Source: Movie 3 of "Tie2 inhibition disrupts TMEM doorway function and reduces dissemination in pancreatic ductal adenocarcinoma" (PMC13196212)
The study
The authors image pancreatic ductal adenocarcinoma in living, anaesthetised mice through a stabilised window over the pancreas, to study how tumour cells, macrophages and blood vessels behave together.

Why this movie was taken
It is part of the basic description of untreated tumours. The tumour was grown by injecting YFP-labelled mouse pancreatic cancer cells into the pancreas (probably the C-EMT 3077 line, in a Rag2-knockout host) of a mouse with CFP-labelled macrophages (Csf1r-driven). Green: YFP tumour cells. Blue: CFP macrophages; CFP is also picked up in the green channel, so they can look cyan. Red: 155 kDa TRITC-dextran injected into the blood, marking blood serum and vessels. Multiphoton time-lapse, 25x objective, single panel, 43 frames. Frame interval and scale are not given; no clock or scale bar is visible.

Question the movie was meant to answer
How do tumour cells and macrophages move and behave around blood vessels over time?

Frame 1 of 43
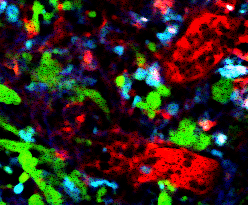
This is a living pancreatic tumour in which cancer cells, macrophages and blood vessels share a crowded tissue, and the movie asks how the first two move and behave around the third. Circulating TRITC-dextran, too large to cross an intact vessel wall easily, fills two broad vessel segments. The dark gaps inside them are probably blood cells, which exclude the dye, so these vessels appear to be carrying blood, though one frame cannot show flow.

YFP tumour cells take two forms: rounded cells, single or clustered between and beside the vessels, and long strap-like cells or strands away from them. The elongated shapes would suit a mesenchymal, motile state, but shape alone does not prove migration.

CFP macrophages are scattered throughout, several close to the vessel walls and some touching tumour cells. In breast tumours, perivascular macrophages can open the endothelium locally and help tumour cells enter the blood; whether that happens here is unknown. Some macrophages also carry TRITC signal, probably dextran they have engulfed, though overlap in depth or spectral bleed-through could contribute. Smaller dextran patches outside the large vessels may be capillaries, leaked serum or loaded phagocytes.

The tumour therefore starts with both cell types already beside vessels, and no tumour cell is clearly inside one.

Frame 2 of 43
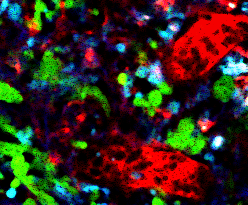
Blood cells are moving inside both large vessels: the dark gaps that exclude TRITC-dextran have a completely different arrangement, while the vessels keep their overall course. This strengthens the earlier view that the vessels carry blood. Two frames cannot give direction or speed, but gaps still this distinct suggest the blood cells are not simply streaming through fast. A small CFP-positive cell within the outline of the lower vessel stays put relative to it as the blood pattern changes, so it may be adhering to the wall, or lying just above or below the lumen.

The tumour cells and macrophages largely keep their neighbours and shapes, including the contacts near the vessels. Upper and lower tissue shift in opposite directions, carrying whole groups together, so this is tissue deformation or breathing motion rather than migration. A small YFP cell left of the lower vessel brightens, probably because it came into the focal plane, though it could have crawled there.

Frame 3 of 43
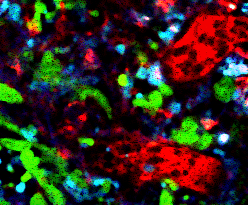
Blood cells keep passing through both large vessels. The gaps that exclude dextran have rearranged again, and the right end of the lower vessel now holds a nearly unbroken pool of labelled serum, so red-cell packing probably varies along the vessel from moment to moment. The CFP cell within its outline shifts by roughly as much as the vessel and the cells just below it, while the blood pattern around it is replaced. That again favours a cell held at the wall or lying just outside the lumen over one carried by blood.

No clear migration is visible. The lower tissue slides as a block, taking strap-like tumour cells, macrophages and vessel together, while the upper tissue hardly moves. Breathing or gut motion during the scan probably shears the image this way, and that also explains the slightly stretched tumour cluster above the lower vessel. A CFP signal now sits beneath the small YFP cell left of this vessel. This may be a macrophage touching it, but a small change in focal depth could have revealed it.

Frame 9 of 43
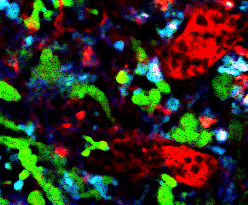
A small YFP cell beside the lower vessel is pushing out toward the dextran-labelled region. It begins compact, elongates obliquely, then becomes Y-shaped, with its bulk near the vessel and two processes trailing. Nearby cells shift much less, so tissue motion cannot explain this, though part of its growing area may have entered the focal plane. The change suggests actin-driven protrusion with slower rear release, though actin is not labelled. A CFP signal on its underside moves forward with it until frame 6. Its front then reaches a second, smaller CFP spot that has hardly moved since the start, possibly a macrophage process, so the cell appears to grow up to this contact. Entry into blood is not shown.

The CFP cell within the lower vessel's outline is creeping too. By frame 8 it has gained a little over one cell width toward the dextran-rich end while the blood pattern is replaced in every frame, which fits crawling on the wall. It is not visible in frame 9.

Most other tumour cells and macrophages hold position. The dim stretch of the lower vessel loses more than half its dextran signal, leaving a bright end with rounded gaps; red-cell packing, uneven perfusion or a focal shift could cause this.

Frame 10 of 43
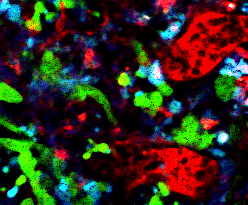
The small YFP cell beside the lower vessel is drawing in one of its two trailing processes. The upper branch has shortened to a stub against the body, while the lower one still ends in a bulb on a thin neck. The body moves no more than the tissue around it, and the CFP spot stays at its leading end. This fits rear retraction after the earlier advance, probably driven by actomyosin contraction, though a slight focal change could also hide a thin branch.

In the tissue near the upper vessel, an isolated CFP cell that had held its place and brightness through frame 9 is gone in this single step. Its neighbours are unchanged, so the cell probably left quickly or dropped out of the plane.

Blood cells have rearranged again in both vessels. In the lower one, the distinct rounded gaps are gone and dextran streaks back into part of the dim stretch, so that loss was not a complete block. A faint CFP spot reappears within its outline, somewhat farther along than before it vanished. That is where the earlier cell would be if it had kept crawling, so focal loss explains its absence better than detachment.

The lowest tissue shifts as a block, stretching cells and vessel together.

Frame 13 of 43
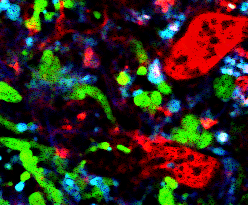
The small YFP tumour cell beside the lower vessel appears to be extending again toward the dextran-filled region. A YFP speck appears beyond its CFP-marked front, rounds into a bulb, then becomes a short rod farther toward the vessel. The old body hardly moves as its rear bulb flattens and dims, which would fit a cell passing its contents forward through a thin, unresolved neck. Because the rod looks detached, it could instead be a shed fragment or a second cell entering focus. It is not shown entering blood.

Dextran brightens just outside the lower vessel, in a patch beside the neighbouring tumour cluster and CFP cells, to about twice its frame 10 level. A dark line separates it from the lumen. This could be a local serum leak, a filling side branch or a focal change.

Near the left strap-like tumour cell, a macrophage gathers into a compact body against the cell's tip, suggesting local movement into contact. Beside the upper vessel, a CFP macrophage is replaced in one step by a compact YFP cell, so departure and focal change cannot be separated.

Blood cells keep rearranging, and the CFP cell within the lower vessel's outline lies farther along than at frame 10, continuing its slow crawl.

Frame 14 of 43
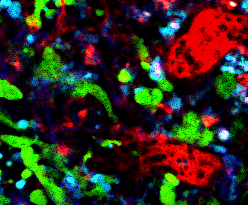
The small YFP tumour cell beside the lower vessel sends out a new protrusion. Its body now continues as a short band over the CFP spot, with its tip short of where the rod lay one frame earlier. A dim YFP piece has appeared farther toward the dextran, at about the distance the rod would have reached by moving on. The study's 3D rendering of this site also shows a separate YFP piece ahead of the band at this time. So either the rod has advanced and a second extension follows it, or the rod has rejoined the body and the dim piece is unrelated. The rear bulb has gone, and a small YFP rod now stands out below the cell's former rear, probably another cell entering the plane.

Blood cells have regrouped. In the upper vessel they crowd the blunt end around a serum-rich centre, and in the lower vessel larger gaps break up the dextran. The CFP signal there is fainter and lies about one and a half cell widths farther toward the dextran-rich end, beyond the tissue shift. A different cell is possible, but the advance continues the direction held since early in the movie, so one cell crawling along the wall remains the simplest reading.

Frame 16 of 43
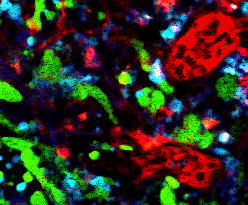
Two small YFP tumour cells beside the dim part of the lower vessel are now moving, both toward the dextran-rich region. In one, the continuous band pulls apart: a bright rod advances toward the vessel, beyond the tissue's slight shift, while the old body holds position and dims near the CFP spot. A cell streaming its contents forward through a thin neck would explain this, but a second cell separating after brief contact is equally plausible. The other changes from a thin rod to a bulb with a tail, then rounds up farther forward, resembling rear retraction after amoeboid-like crawling.

The dextran patch outside the lower vessel brightens over two steps to nearly three times its frame 10 level, while the main lumen does not brighten. A transient local leak is a real possibility: in another mouse model of pancreatic cancer, 155 kDa dextran escaped in brief local bursts and then cleared (PMC9198798). A side branch refilling with serum or refocusing would look similar.

Blood cells now break up the upper vessel's serum-rich centre. The CFP cell in the lower vessel is faint but holds about its last position, and a second weak CFP signal appears behind it.

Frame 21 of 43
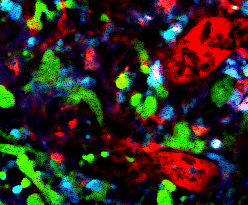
CFP-positive cells inside the lower vessel's outline are travelling along it. The leading cell advances toward the dextran-rich end through frame 19, then shifts only about as far as the surrounding tissue. The blood pattern is replaced in each frame, so this cell is much slower than the flow, as expected for one crawling on the wall. Dextran over it is only about a third to half as bright as around it, so it excludes serum much as blood cells do, which favours a place within the lumen. A second, rounder CFP cell appears behind it, brightens, then fades. Csf1r reporters also mark monocytes, so these are probably adherent monocytes.

The leading YFP rod keeps advancing to frame 18, then pauses, shortens and dims near the dextran margin. It may be leaving focus; entry into blood is not shown. The first cell's YFP body fades out beside the CFP spot, which stands alone for several frames before YFP returns to it. Behind it, the following tumour cell becomes lobed.

The dextran patch outside the vessel fades by about a third from its peak while the lumen stays bright. A rapid rise followed by slower decline fits a transient leak now clearing, though a refilled branch or focal change is not excluded.

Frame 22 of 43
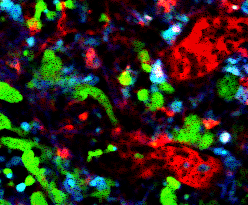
The trailing CFP-positive cell inside the lower vessel's outline continues toward the dextran-rich end, gaining about half a cell width while the blood pattern around it changes completely. It is distinct again, so its earlier fading was not departure. The leading cell seems to gain as much, but frame 21 was caught during a tissue shift. Compared with frame 20 it has hardly moved, so it has probably paused near the vessel's end while the second closes in. Two cells following the same course still suit monocytes crawling on the endothelium.

The leading YFP rod stays near the dextran margin, moving about as far as nearby tissue, so it has paused rather than entered blood. The tumour cell following it elongates from a lobed shape and narrows the gap to the YFP body by the CFP spot, probably extending a new protrusion.

Other large shifts are block deformation, which also stretches the strap-like tumour cells. The dextran patch above the vessel brightens somewhat but stays below its earlier peak, so the overall decline since that peak is uneven, and fluctuating filling or focus may add to any leak.

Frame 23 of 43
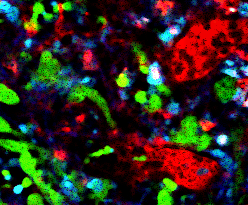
Both small YFP tumour cells beside the lower vessel are pushing forward again. The following cell bridges the gap to the YFP body at the CFP spot, forming one tapered band, while a small bulb stays behind and shifts only with the tissue. This fits a cell streaming its contents forward and leaving a rear remnant on an unresolved neck, but two cells touching would look the same. The leading rod lengthens and brightens, its front gaining toward the dextran while nearby tissue slides the other way. That weakens the earlier idea that it was leaving focus; it still shows no entry into blood.

In the lower vessel, the leading CFP cell barely gains on the tissue and the trailing one fades, so steady travel is not supported here. In the upper vessel, the central serum pool breaks up, yet a dextran loop around a dark core persists at the blunt end, suggesting slower blood in that pocket.

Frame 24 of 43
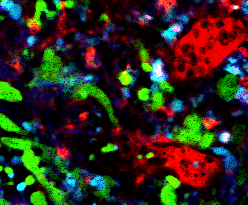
The small YFP tumour cells beside the lower vessel are converting their last protrusions into forward movement. The following cell's tapered band shortens from the rear into a compact body, while its front and the CFP spot gain slightly on the tissue, which has mostly shifted together. This fits rear retraction, probably by actomyosin contraction, after the forward push. The small bulb stays behind, so it may be a shed remnant or a separate cell. The leading rod becomes a smaller rear bead and a larger front bead that moves farther toward the dextran, suggesting contents squeezed forward through a thin neck; fragmentation or a focal change could look similar.

In the lower vessel only one compact CFP signal remains, between the two earlier positions. The trailing cell may have advanced as the leader left focus or detached, but identity is lost. In the upper vessel blood cells regroup into distinct rounded gaps, yet the dextran loop at the blunt end moves only with the tissue, strengthening the case for slow blood or an adherent, unlabelled cell there.

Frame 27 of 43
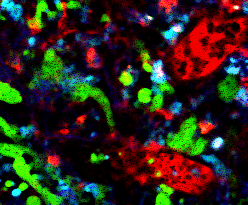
The leading YFP body beside the lower vessel crawls about two body widths to the dextran margin, then moves only with the tissue. Its rear bead stays behind and fades, as does the bulb behind the following cell. Remnants shed or drawn in after a forward push would do this, though focal loss could too. The following cell changes shape without net advance, but a faint YFP bead appears ahead of its CFP spot.

A second YFP body appears within the vessel's outline at frame 25 and persists as the blood pattern is replaced, so it is not freely carried. It could be adherent inside the lumen or lie above or below it, and crossing of the wall is not shown. These bodies are far smaller than neighbouring tumour cells, so fragments or YFP-bearing phagocytes are possible.

Two CFP-positive cells are visible in the vessel again. In the last frame the trailing CFP cell and the new YFP body both drop back, just as the tissue slides the same way, so this is probably distortion rather than reversed crawling.

Beside the lower left strap-like tumour cell, a small YFP cell with a CFP cap at its front moves about one cell width toward a macrophage there, so motility is not confined to the vessel.

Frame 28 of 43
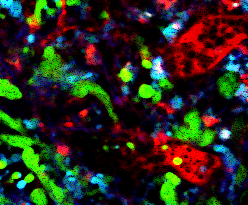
The following YFP body beside the lower vessel appears to pass its contents forward. Its double-lobed rear shrinks to one dim bead beside the CFP spot, while a faint bead ahead becomes a bright oval. This fits a thin cell streaming past a CFP-marked contact that has moved very little, though a focal change could redistribute brightness.

Both YFP bodies farther along lie about half a body width ahead of where they were before the last tissue shift. The one within the vessel's outline seems to jump farther than that, but much of the jump is recovery from the displaced frame 27. Slow travel along the inner wall would suit it. Yet the dextran signal over it is no weaker than around it, unlike over the CFP cells, so it could lie above or below the lumen or itself carry dextran. Only one CFP cell is now visible in the vessel, near its end, and which of the two it is cannot be told.

In the upper vessel, finer, streaked gaps replace the large rounded ones and the blunt-end dextran loop breaks up, weakening the idea of an adherent cell there. The strap-like tumour cells move only as a block, while the small CFP-capped YFP cell has come to lie beside the macrophage near them.

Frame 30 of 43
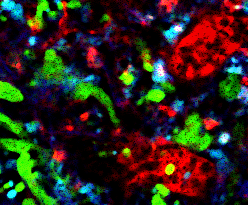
A round YFP tumour cell between the two vessels shifts its bulk by about half a cell width into the lobe beside the perivascular macrophage. It becomes oval with a trailing tail, while its neighbours barely move. This fits contents pressed into an existing protrusion, though a change in depth could redistribute its brightness.

In the lower vessel, the CFP cell and the YFP body hold their spacing at first, then close it by more than a quarter in the last step. The CFP cell appears to drop back, but this frame was caught while the lower tissue slid the same way, so reversed crawling is not secure. The YFP body stays nearly fixed while the blood pattern is replaced, suggesting wall attachment or a position outside the lumen.

Dextran partly returns to the dim stretch and now surrounds the following YFP body, which has rounded without advancing. My earlier "vessel edge" was therefore a changing dextran boundary, not necessarily the wall, and this body may already lie within or over the lumen. The leading body fades in place, probably out of focus; entry into blood remains unproven. Coarser gaps in both vessels suggest clustered blood cells.

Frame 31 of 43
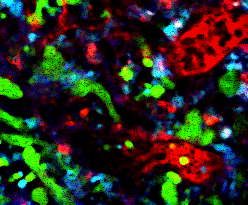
The YFP body within the lower vessel's outline is moving toward the dextran-rich end. It and the CFP cell ahead of it both outpace the tissue in this step, but frame 30 had caught both during a tissue slide. Compared with frame 29, the YFP body has gained about three-quarters of a body width while the CFP cell has hardly moved. Their narrower spacing therefore comes from the YFP body catching up, not from the CFP cell retreating. With the blood pattern replaced again, slow wall-associated movement still fits better than free carriage, but a position inside the lumen is not proven for the YFP body.

The leading YFP body, which had faded, is visible again slightly farther on, supporting focal loss over disappearance. The following body elongates obliquely without net advance as dextran withdraws around it, so the labelled serum comes and goes past a cell that stays put.

CFP signal appears in a notch of the round YFP tumour cell between the vessels, possibly a macrophage process making contact or one entering focus. Blood cells cluster at the upper vessel's blunt end, leaving a serum-rich rim.

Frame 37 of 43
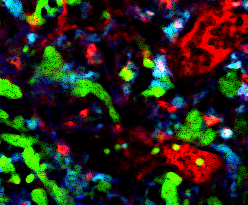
The small YFP bodies at the lower vessel are travelling along a shared path toward its dextran-rich end. The following body turns oblique, rounds up and advances about three body lengths, fastest in the last step, while neighbouring tumour cells stay put. The body within the vessel's outline gains about one and a half widths as the blood pattern changes around it. Several bodies moving slowly in file suggests crawling along a wall or tissue track, though depth and tumour identity remain unproven. The leading body brightens but gains little, and the CFP spot behind them creeps about its own width the same way. The CFP cell in the vessel fades as the YFP body nears it.

The YFP cell between the vessels draws into a tapered spindle. The CFP body first seen in its notch slides along its tail, brightens through frame 35, then is gone by frame 37, which looks like a brief macrophage contact.

Near the lower left strap-like cell, the small CFP-capped YFP cell touches the resident macrophage, whose CFP body then curves and disappears by frame 36, leaving two small YFP cells. A larger YFP cell then enters beside them.

Dextran withdraws from the lower vessel's dim stretch, consistent with uneven perfusion or focus.

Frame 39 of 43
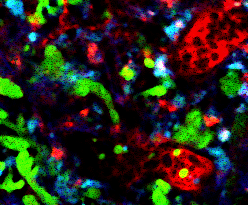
The small YFP bodies advance little in this interval. The one within the lower vessel's outline first shifts toward the vessel's lower edge, then drops back most of a body width relative to nearby cells. This drop comes in a frame in which the whole lower tissue slides the same way, so a displaced scan explains it more simply than reversed crawling. The leading body gains most of a width, then moves with the tissue, while the following one stalls and dims. Stop-and-go movement of this kind fits crawling better than transport by blood, though depth and identity remain uncertain.

CFP signal reappears just beyond the vessel body, so overlap or focal loss explains its earlier fading better than departure, if it is the same cell. Farther back, a YFP body beside the CFP spot rounds up and brightens, and both gain slightly on the tissue. It is another YFP body at this same contact.

Between the vessels, the CFP bridge from the macrophage to the spindle-shaped tumour cell narrows to a spot that still touches the tumour cell, probably a partly withdrawn process or a focal change. Blood cells in the upper vessel regroup into distinct rounded gaps.

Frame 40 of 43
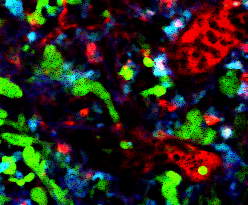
The YFP body within the lower vessel's outline is back at the dextran-rich end, slightly ahead of where it was at frame 38. Its apparent retreat and return therefore happened while the lower tissue slid away and came back, so they are best read as distortion around a cell that keeps creeping forward. Its persistence while the blood pattern is replaced still suits a wall-associated cell.

The leading and following YFP bodies and the beads farther back nearly fade out together. The faint traces that remain lie more than a body width beyond the frame 38 positions, so both bodies probably advanced as well as dimmed. A shared depth change explains the fading better than simultaneous departure, and may also hide the CFP cell beside the vessel body. The YFP body at the CFP spot stays visible and shifts mainly with the tissue.

Serum now fills most of the lower vessel's dextran-rich end, with far fewer gaps; the upper vessel's blunt end loses its rim. Between the vessels, the spindle-shaped tumour cell's tail becomes slightly shorter, suggesting partial retraction, and a CFP spot still links it to the macrophage side.

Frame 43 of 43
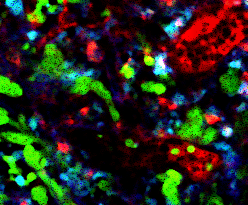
Near the lower left strap-like tumour cells, a macrophage appears to move into the gap between neighbouring YFP cells. Its CFP body shifts inward over successive frames while the larger YFP cell behind it thins and reshapes, and the curved tumour cell there ends as a rounded body beside it. A dim CFP spot was already in the gap, so a second macrophage coming into focus could mimic the last step.

At the lower vessel, the leading and following YFP bodies reappear close to their faint traces in frame 40, supporting focal loss. The body within the outline advances slightly, then dims just as the leading one brightens, so they probably lie at different depths. Three YFP bodies now lie within the outline. The YFP body and CFP spot behind them creep forward together by roughly half a body width, beyond the tissue shift, suggesting a travelling pair or one doubly labelled cell.

The spindle cell's tail thickens bluntly as the nearby CFP bridge fades. Blood cells keep rearranging, and the dim stretch of the lower vessel now has less dextran than at any earlier time. The movie ends with local motility around perfused vessels, without demonstrated intravasation.

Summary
In this pancreatic tumour, cancer cells and macrophages share tissue around two large vessels, where dextran-excluding blood cells rearrange in almost every frame. Most YFP tumour cells and CFP macrophages keep their neighbours from frame 1 to 43, and many apparent shifts are block deformation of the tissue. Motility is concentrated at the lower vessel. A small YFP cell there becomes Y-shaped by frame 9, with its front at a nearly stationary CFP spot, then draws in a trailing process. From frame 12 onward, small YFP bodies appear beyond that spot and move in steps toward the dextran-rich end; by frame 43 three lie within the vessel's outline. A CFP cell within the outline creeps about six cell widths the same way between frames 1 and 23, then stops near the vessel's end, and a second follows. Dextran just outside this vessel nearly triples between frames 10 and 16, then declines unevenly, while the vessel's dim stretch loses most of its dextran by frame 11 and never fully recovers. Between the vessels, a round tumour cell becomes a tapered spindle at frames 30–37. Without a reliable interval, no speeds can be given.

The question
The movie answers this partly. Most tumour cells and macrophages around these vessels stay put, while a few small YFP bodies travel toward and along the lower vessel in stop-and-go steps (frames 9–43), all toward the same end. The brief backward steps (frames 21, 27, 30 and 39) fall in frames in which the tissue itself slid, so true reversal is not shown. Most macrophages remain perivascular. Others make local contacts: a CFP body lies against the spindle cell at frames 31–36, CFP-bearing cells move among small YFP cells at the lower left (frames 18–43), and isolated CFP cells vanish in single steps at frames 10 and 13. The movie does not show that macrophages guide tumour cells or that tumour cells enter blood. The view cannot fix whether YFP bodies lie inside the lumen or above or below it, and they may not be intact tumour cells.

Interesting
First, successive YFP bodies reach the same CFP spot and go on along one path at the lower vessel (frames 9–43), while the spot itself begins to creep forward. In breast tumours, macrophages and tumour cells stream together toward vessels (PMC5946803); here the bodies could be tumour cells, fragments or YFP-bearing phagocytes. Confidence is high for movement and low for identity or lumen position. Z-stacks with endothelial, nuclear and CD45 labels would test this.

Second, the CFP cell within the vessel advances steadily while the blood pattern is replaced, and excludes dextran as blood cells do. It could be a crawling monocyte; patrolling monocytes move along endothelium with or against flow and need integrin LFA-1 (PMC5742122). Confidence is high for slow travel, moderate for lumen position and low for identity. Labelling Ly6C and CX3CR1, with LFA-1 blockade, would test it.

Third, the dextran rise beside the vessel at frames 10–16 comes as YFP bodies first appear beyond the CFP spot. Another mouse model of pancreatic cancer shows transient local bursts of 155 kDa dextran (PMC9198798), so this may be a brief vascular opening, although a filling side branch or focus shift could mimic it. Confidence is low to moderate. An endothelial label with volumetric imaging would separate these.

